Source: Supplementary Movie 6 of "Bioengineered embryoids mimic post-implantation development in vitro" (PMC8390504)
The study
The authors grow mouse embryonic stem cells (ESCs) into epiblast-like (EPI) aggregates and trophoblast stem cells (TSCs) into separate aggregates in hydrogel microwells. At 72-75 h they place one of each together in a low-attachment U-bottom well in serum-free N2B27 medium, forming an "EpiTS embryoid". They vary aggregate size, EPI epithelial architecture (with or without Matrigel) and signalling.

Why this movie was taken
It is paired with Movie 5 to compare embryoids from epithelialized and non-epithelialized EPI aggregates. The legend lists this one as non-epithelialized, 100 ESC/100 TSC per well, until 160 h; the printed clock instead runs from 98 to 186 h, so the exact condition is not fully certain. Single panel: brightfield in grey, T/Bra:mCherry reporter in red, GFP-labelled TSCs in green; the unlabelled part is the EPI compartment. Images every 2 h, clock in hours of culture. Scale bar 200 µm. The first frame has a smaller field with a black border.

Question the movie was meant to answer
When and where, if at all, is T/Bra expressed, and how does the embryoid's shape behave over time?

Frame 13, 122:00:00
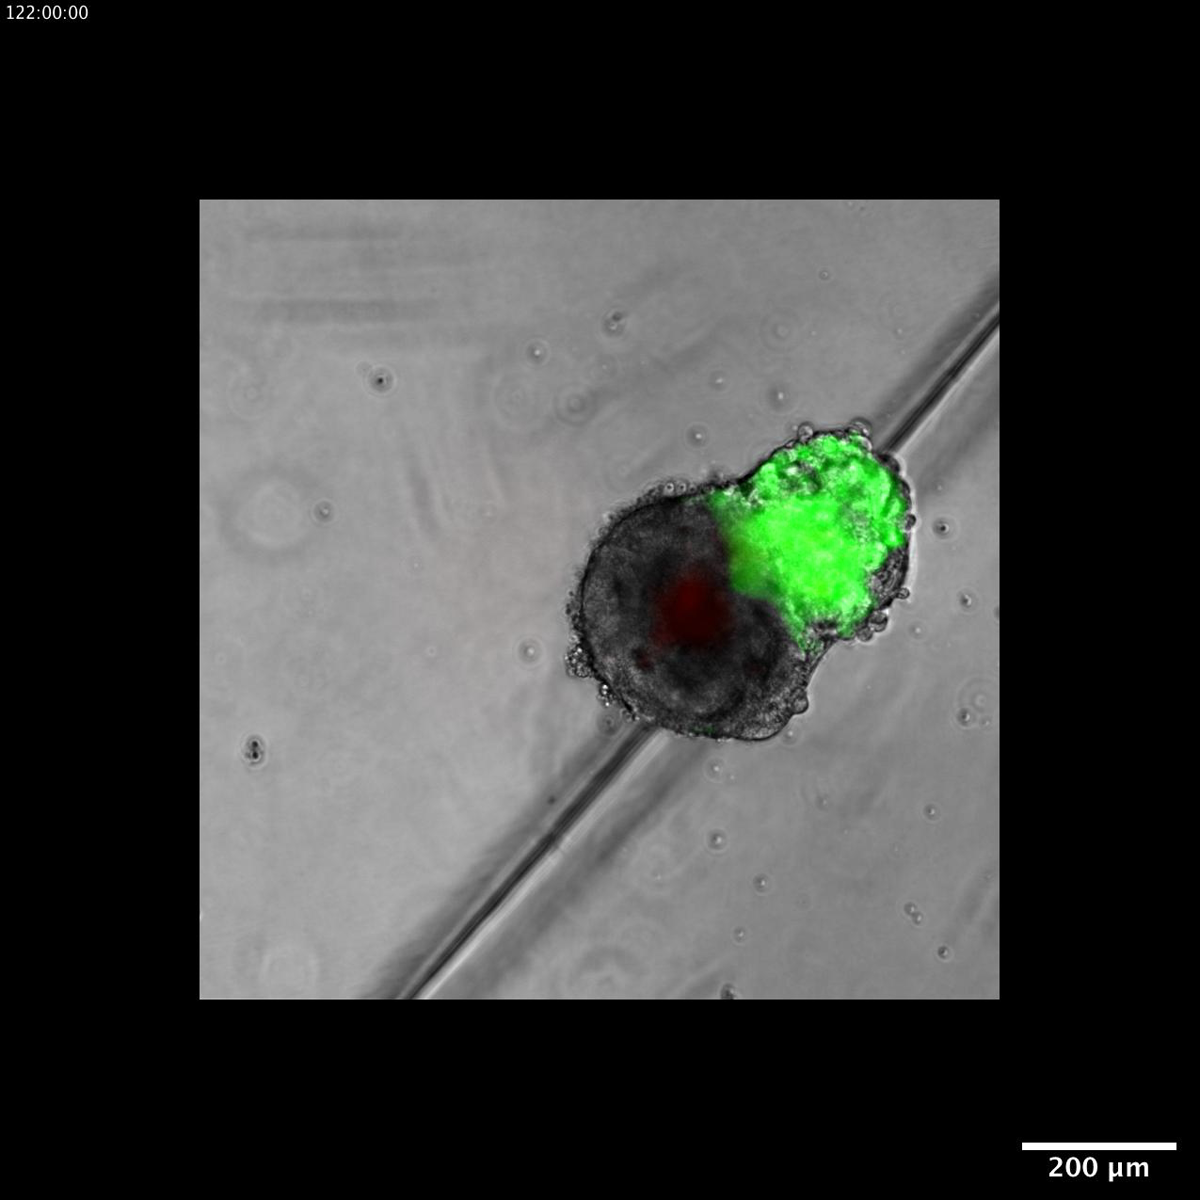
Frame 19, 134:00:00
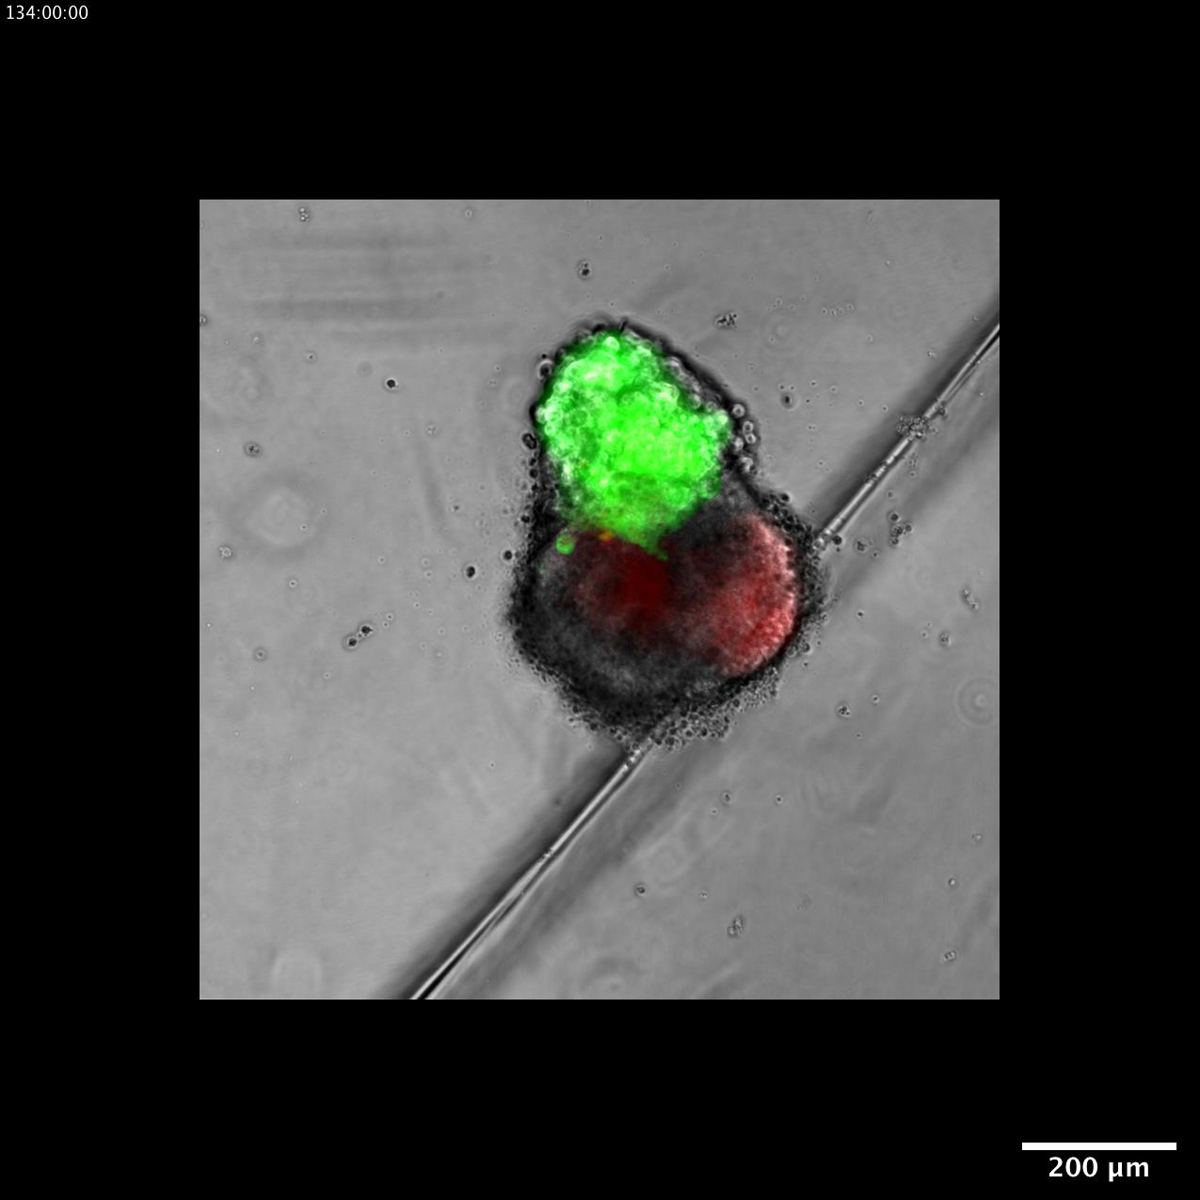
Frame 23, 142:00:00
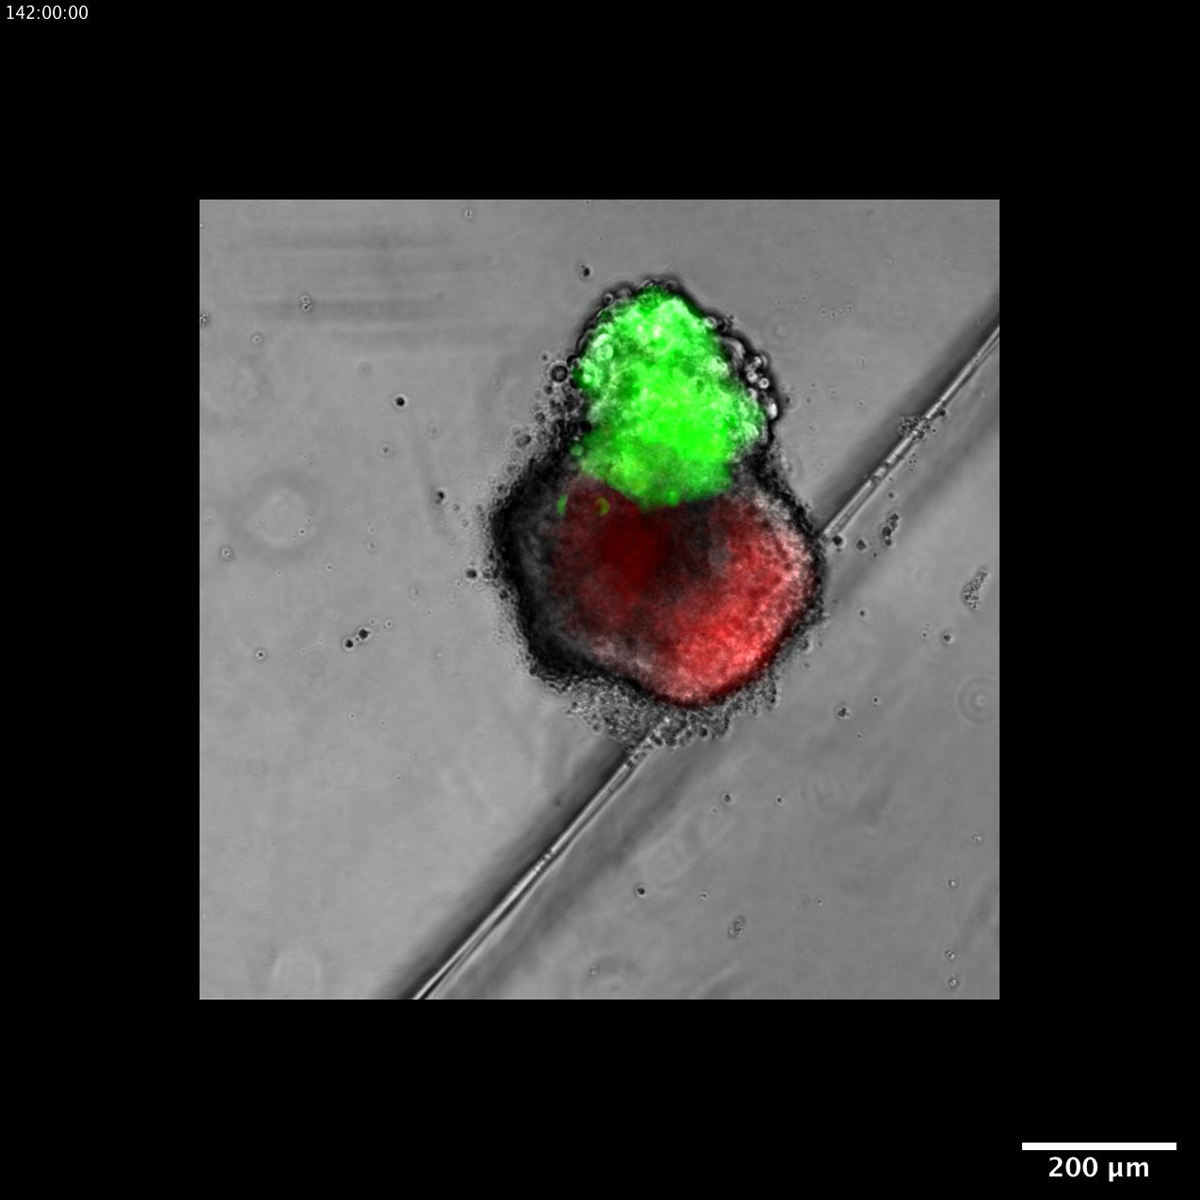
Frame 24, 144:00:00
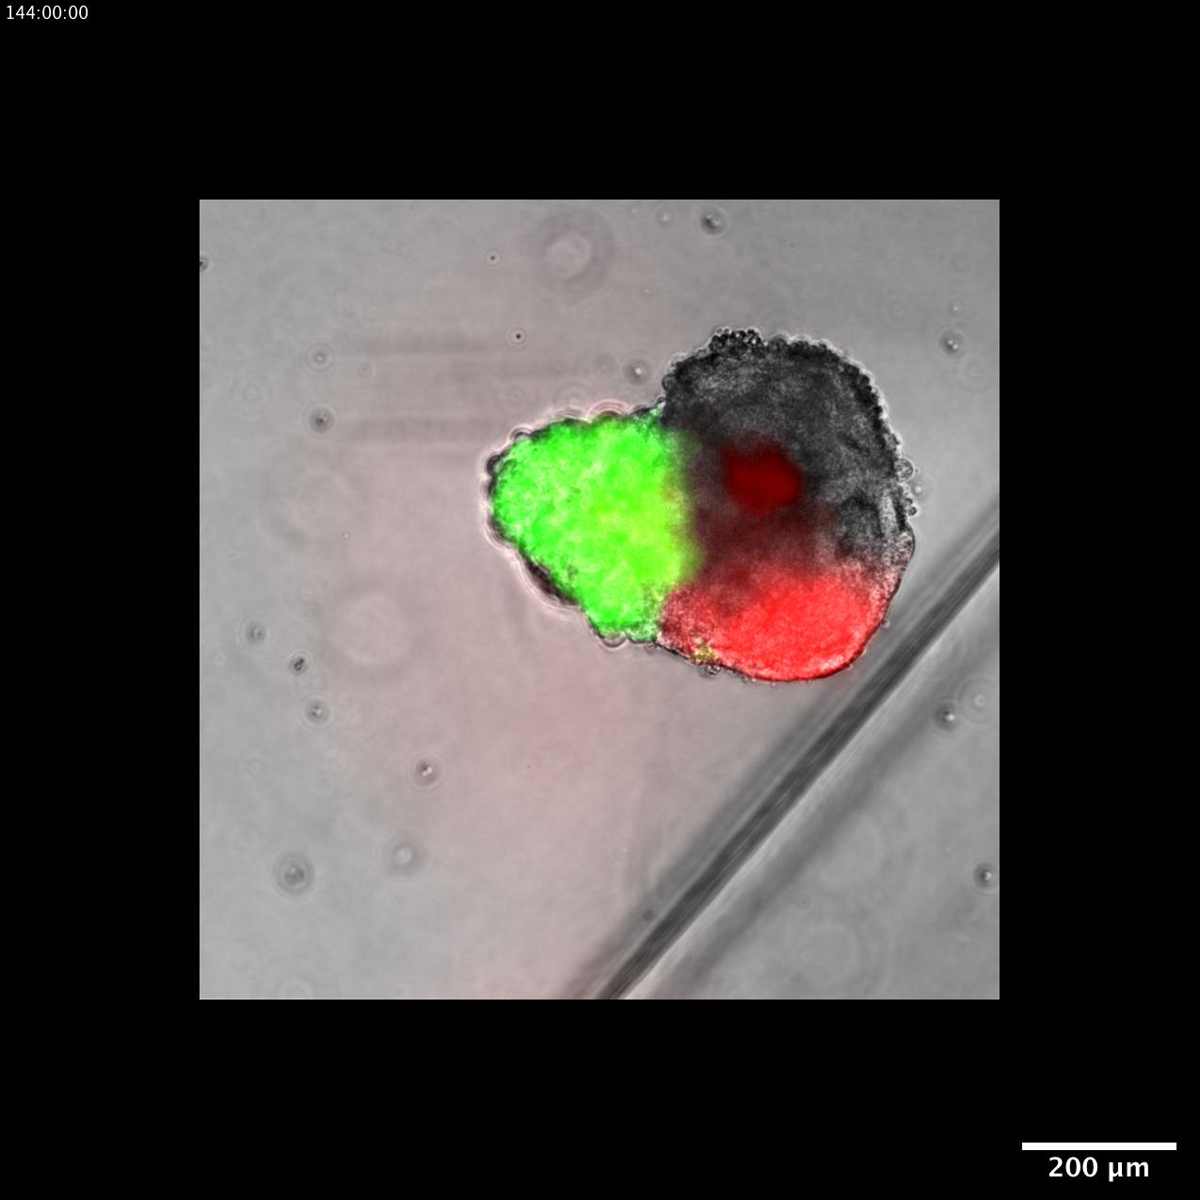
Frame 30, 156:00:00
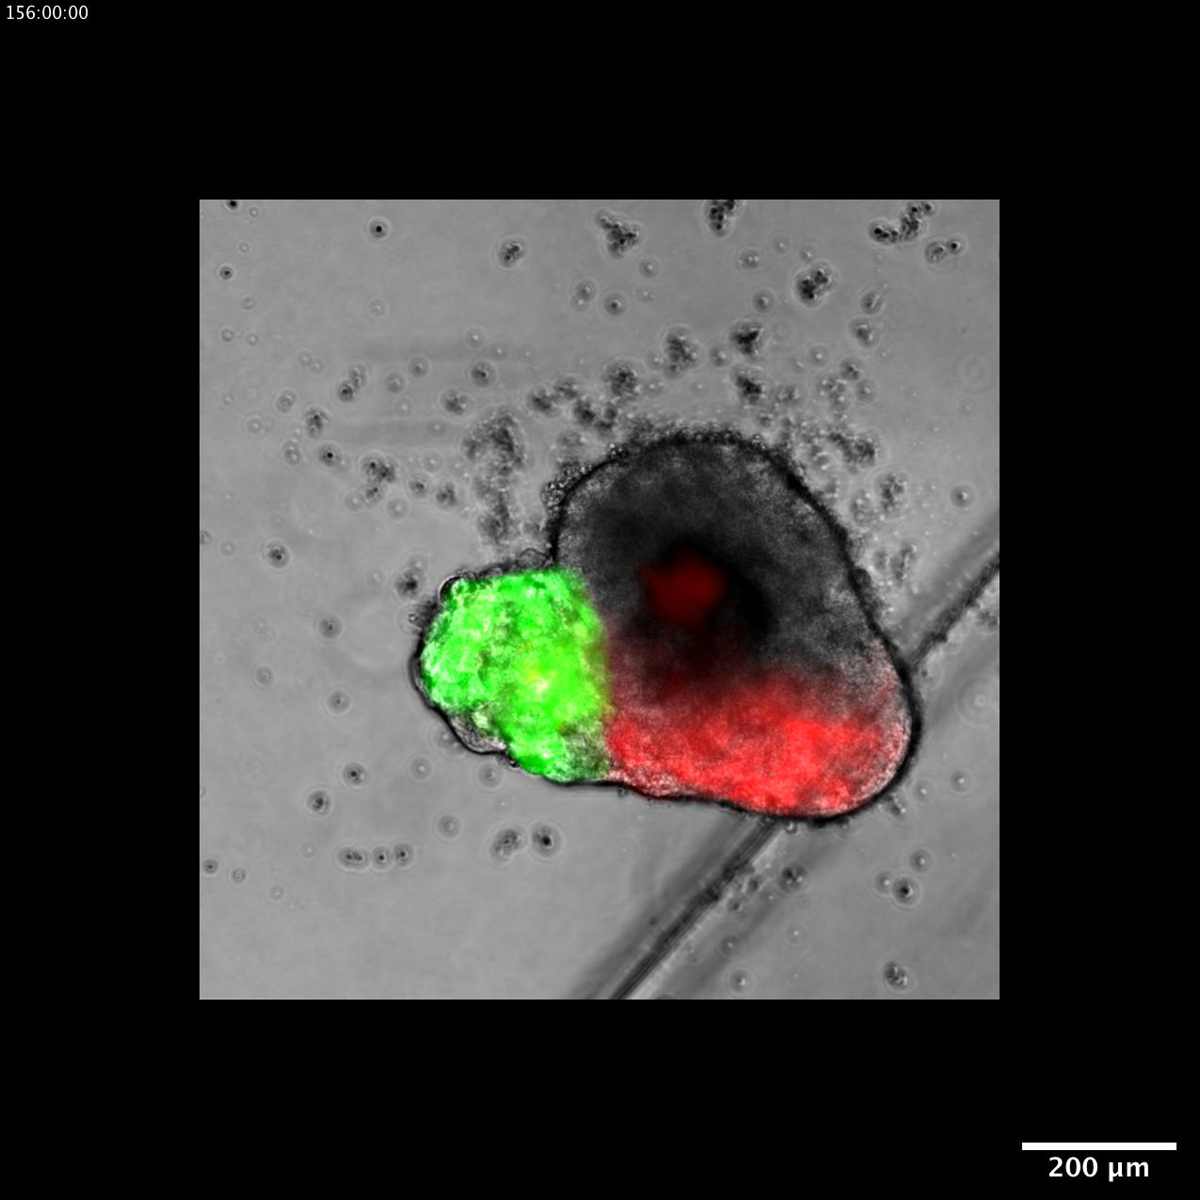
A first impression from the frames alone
A deep mCherry domain may be a second T/Bra population present from early on, hidden while the embryoid lay on its other face. Seen: looking from EPI toward trophoblast, the T/Bra flank lies on the right at 128-142 h, on the left at 144-166 h, and on the right again from 168 h. The two handling steps therefore turned the embryoid over and roughly back. On the first face (most clearly 132-142 h), dim signal spreads broadly from the core toward the trophoblast and the opposite shoulder. On the other face it is a compact disc. When the first face returns at 168 h, broad internal signal is there at once, and it later resolves into cell-scale strands. Inference: the broad haze at 132-142 h and the late strands could be one deep T/Bra domain nearer this face, with the disc its blurred far-side view. That would mean two T/Bra sites, inner and marginal, from about the time of flank onset. It revises the notes, which treated the early core mainly as autofluorescence. Autofluorescent dying tissue could still contribute.

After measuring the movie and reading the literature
Hidden second T/Bra site: possible, not shown
In the one embryoid filmed here, which turned over at two handling steps, a dim red glow inside looks broad from one side and compact from the other, but an older core signal plus one wrap-around T/Bra band could explain it as well as a separate second T/Bra site.

The decisive tests, reporter-free embryoids, sections and views in depth, are absent, so a hidden second T/Bra site is neither shown nor excluded. Everything below concerns one embryoid.

It changed hand at 2 of 2 handling steps, between 142 and 146 h and between 166 and 170 h. A mirrored fit beats a same-hand fit at both steps, and a within-session control prefers the same hand strongly. The mirrored fits are poor, so the roll may be partial.

Within the first session the internal signal changes. At 122-124 h, before any visible flank, there is a compact core of half-width 22-27 um. By 142 h it has spread to 71 um. After turning, a disc of 25 um remains. Thus the contrast between broad and compact is not purely one of faces. The disc resembles the earlier core more than a blurred view of the haze, since blurring should widen a signal. Two cautions apply: the embryoid was still moving until about 126 h, so its early face is assumed, and a clipped display floor could hide a faint skirt. The disc also widens to 39 um by 166 h. Core and disc lie on tissue that is black in brightfield, and Movie 4 has dim patches on dark cores before a clear flank, under strong background. Autofluorescent or dying tissue is a good candidate for the core.

The haze grows from 38 to 71 um in a steady position, together with the flank. Mean trophoblast red falls from 14 to 10 after 130 h, although it had risen from 6 to 14 before. I infer that some haze is T/Bra reporter. It need not be a second site: on the other face the T/Bra band runs unbroken from trophoblast to tip, and an incomplete roll could place its proximal part over the interior. Against this, the haze lies across the axis from the flank, with a dim gap at 128-134 h.

The strands appear between 174 and 176 h as red, GFP and debris sharpen together, so focus revealed at least part of them.

A dim core apart from a flank occurs in 2 of 4 other distinct embryoids (Movies 4 and 7), not in Movie 5. Movies 8 and 9 are identical in 7 of 7 sampled frames.

The source paper already shows internal T/Bra in this condition at 144 and 168 h and trailing stripes in epithelialized embryoids. What is left is a caution, from one case: a single view of a freely turning embryoid can change its apparent T/Bra pattern.

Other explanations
1. Separate deep T/Bra site from about flank onset, as the reader proposed (about 20%). For: haze grows with the flank, a dim gap separates them at 128-134 h, internal signal returns with the first hand. Against: a compact core is visible before the flank; a blurred far view of the haze should not be narrower and sharper than it (25 vs 71 um), though a clipped floor or absorbing tissue could hide its skirt. Seen: the gap. Inferred: a second population.
2. All early core and haze is autofluorescence or dead tissue (about 15%). For: black core, heavy shedding, Movie 4. Against: half-width 38 to 71 um in a steady position in 14 h, with the flank's time course. Untested: reporter-free control.
3. Only scattered flank light or display change (about 5%). For: flank mean and trophoblast red jump at handling; flare. Against: core precedes flank, a dim gap separates them, and the haze changes shape.
4. Swap of embryoid at handling (under 5%). No landmark excludes it; mask area is continuous across 142-146 h (146,628 to 145,521 px, a check, masks include some scratch line).
5. Strands arise from flank cells after 144 h: compatible with the best explanation and not excluded, because the view changes between 166 and 170 h.

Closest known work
Nearest: PMC8390504, the source (opened in parts): same system, internal T/Bra at 144-168 h and trailing stripes. Left over: the view dependence in 1 embryoid, and an untested early inner site. PMC9033300 (opened at passages): gastruloids with an E-cadherin/Sox17 core at the tip surrounded by sparse T-Bra cells, and islands flowing to the tip among T-Bra cells; no trophoblast, no separate early inner T-Bra site in the passages read. PMC13197165 (opened at passages): dual-view two-photon imaging of gastruloids; fourfold fewer cells detected at 200 um depth in PBS mounting; supports caution about one-view images, but a different method. PMC5702072 (opened, word search gave no match; abstract read): T/Bra localises to one end of gastruloids.

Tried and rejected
The first core tracker locked onto dark edges and flank; its core numbers were discarded and replaced by a check. Frame-to-frame speckle correlation was unstable (0.14-0.63, implausible shifts), so it supports neither live cells nor scatter. Registration first returned nothing and was rerun. The Movie 7 dark-core mask changes size greatly (84 to 130,039 px) and its core p95 was 43 at 142 h and 42 at 144 h, so a loss of core at handling there is NOT shown by that measurement; only the maps suggest a change. Strands as newly formed at 176 h: rejected, because GFP and debris sharpen in the same interval. Not run, no calls left: matching an unclipped or thresholded haze to the disc, and a two-angle roll model.

